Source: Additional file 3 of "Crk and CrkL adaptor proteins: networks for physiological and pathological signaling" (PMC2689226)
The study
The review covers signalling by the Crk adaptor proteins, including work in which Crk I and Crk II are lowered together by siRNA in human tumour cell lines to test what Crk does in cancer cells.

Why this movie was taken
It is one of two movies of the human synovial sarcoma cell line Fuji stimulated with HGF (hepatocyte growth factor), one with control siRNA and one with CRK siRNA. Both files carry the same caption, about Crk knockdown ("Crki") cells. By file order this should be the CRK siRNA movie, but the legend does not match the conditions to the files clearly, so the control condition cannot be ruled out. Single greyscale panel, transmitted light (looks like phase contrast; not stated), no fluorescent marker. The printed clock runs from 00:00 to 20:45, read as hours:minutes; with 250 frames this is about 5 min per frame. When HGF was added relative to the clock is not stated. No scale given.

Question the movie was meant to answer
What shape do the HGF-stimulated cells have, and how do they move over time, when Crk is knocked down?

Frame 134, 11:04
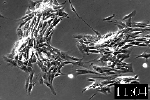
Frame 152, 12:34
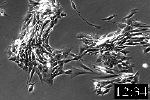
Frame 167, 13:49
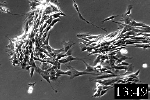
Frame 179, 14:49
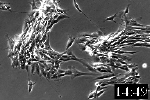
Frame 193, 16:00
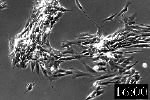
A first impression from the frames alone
Final aggregates form where bright pile-ups and converging cell streams already existed hours before. Seen: the left flank is a bright convergent lobe from about 11:04-12:34, and the right island's inner middle holds bright bodies from about 14:44. The densest masses at 20:45 lie at or close to these places. Cells fan out from an inverted-V convergence in the left island at 11:04-11:14 and again at 16:35-17:00. Established: in other aligned cell layers (neural progenitors, myoblasts), orientation defects can gather cells into mounds. Inference: the orientation field of these spindle cells may set where a tumour-like aggregate starts. This link was not tested here.

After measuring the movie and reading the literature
Tumour cell clumps form where cells started brightest
In one 21-hour movie of synovial sarcoma cells, all three clumps seen at the end lie near spots that were among the brightest at the start, and no evidence was found that breaks in the cells' alignment pattern decide where they form.

The observation holds for position, but its explanation does not. The cause of the clumps cannot be tested here: there are no nuclei, heights, forces or treatments, and only one field with three masses, one cut by the frame edge.

The first reader traced two masses back to 11-15 h. They go back further. The three brightest peaks in frame 1 each lie within 10 px of a different final mass, which random tissue points never did in 4000 draws. The claim has limits: averaging frames 1-10 gives 2 of 3, three of the six brightest early peaks became nothing, the final top position was only at the 73rd-77th percentile early, and peaks wander by up to 17 px. Across tissue, first-frame brightness correlates 0.59 with the final map, against 0.30 for shifted maps, and such persistence is ordinary throughout the movie. Distance from the island edge predicts nearly as well (R2 0.25 against 0.30; 0.37 together).

The reader proposed that breaks in the alignment of these spindle cells choose the sites, and named the test. I ran it. Detection worked on synthetic defects of both signs. Defects between 10 and 17 h added little to starting brightness (R2 0.298 to 0.309) or to 10-17 h brightness (0.497 to 0.500). At four smoothing scales, positive defects, negative defects and splay stayed within the null, while planted defects gave 0.69. A few defects do lie near the top mass, and three masses cannot exclude a weak effect. The inverted V is real, but its apex is about 22 px from the left mass. The right-island bright bodies at 14:44 are rounded bodies about 15 px away.

Late compaction is seen: tissue fraction fell from 0.62 to 0.54 and the left neck from 35 to 24 px after frame 205; brightness passed its earlier maximum at frames 206, 228 and 231. Flow is clearly convergent at only one of three sites before frame 230. An optical change at the same time, with one of three control spots also brightening, makes the brightness less certain than the shape change. I infer that bright, probably thicker, inner regions persist and then condense.

The source review does not describe this. Its 'flat, static' knockdown cells look more like Additional file 2, which ends before compaction, so no Crk conclusion follows. The nearest opened work is condensation of contractile, adhesive fibroblast sheets; gathering at positive defects is known elsewhere. What remains is an ordinary new example.

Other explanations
1) Orientation defects set the sites. For: published in other cells; a few defects of both signs lie 2-4 px from the edge-cut top mass, with defect density there at the 84th-85th percentile. Against: defects add little to starting brightness (R2 0.298 to 0.309) or to 10-17 h brightness (0.497 to 0.500); the nearest +1/2 defects are 15 and 21 px from the left and right masses, against a random median of 13; over four smoothing scales the +1/2, -1/2 and splay maps stay within the shifted-map null for the final map (-0.13 to 0.02) and for the change (-0.03 to 0.16), while a planted map gives 0.69. The highest value, splay against change at 7 px, ranks only 0.83. With three masses a weak effect cannot be excluded. About 0.07.
2) Island geometry alone: masses form far from edges whatever the density. For: edge distance r = 0.50, R2 0.25. Against: starting brightness still adds (0.25 to 0.37). As sole cause about 0.15; as a contributor likely.
3) Focus or illumination change makes the masses. For: background drop, fading specks, one of three control spots brightens. Against: sites bright from frame 1; neck and area shrink. As full cause 0.03; as contributor to late brightness about 0.4.
4) Rounded bodies seed the right mass. Against: about 15 px off; the right site was already at the 90th percentile or above. About 0.05.
5) A late culture change (medium, HGF, crowding) triggers compaction at existing sites. For: onset at three sites within about 2 h (frames 206-231). Untested; about 0.2, compatible with the main reading.

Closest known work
Nearest opened: PMC8478414 (passages), where rat embryonic fibroblast sheets retract and condense into aggregates on soft substrates, needing contractility and cell-cell adhesion; it cites active dewetting in MDA-MB-231 sheets. Same: spindle cells, retraction, aggregates. Differs: micropatterns, soft substrate, non-tumour cells.
PMC10372565 (passages opened): fibroblast density rises at imposed +1 and falls at -1 defects, probably through division; it summarises gathering at positive defects in other cells. Differs: imposed defects; no such link seen here.
PMC10019763 (passages opened): bilayers start at stationary +1/2 defects in confluent myoblasts. Differs: confluent sheet; no such link seen here.
Not opened: PMC3435317 and PMC5567493 (abstract openings only); Kawaguchi 2017 and Guillamat 2022 (known only as cited).
Left as new: only that in one synovial sarcoma field the sites of late compaction match spots bright at the start; the searches returned no paper on this.

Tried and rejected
Defect detection at smoothing 3, 4, 5 and 7 px; the first synthetic check failed because the singularity sat on a pixel; corrected checks, including texture images, found both signs. First tissue mask too generous (0.72-0.8 of the field); replaced by a tighter one (0.69 to 0.51). An earlier statement of mine that the top and right sites were always above the 90th percentile was wrong under the tight mask and is withdrawn. Optical flow recovers only about half of a synthetic convergence. Matched-time area comparison with file 2 failed and is not used. Sharpness fell late, mostly in the left mass.

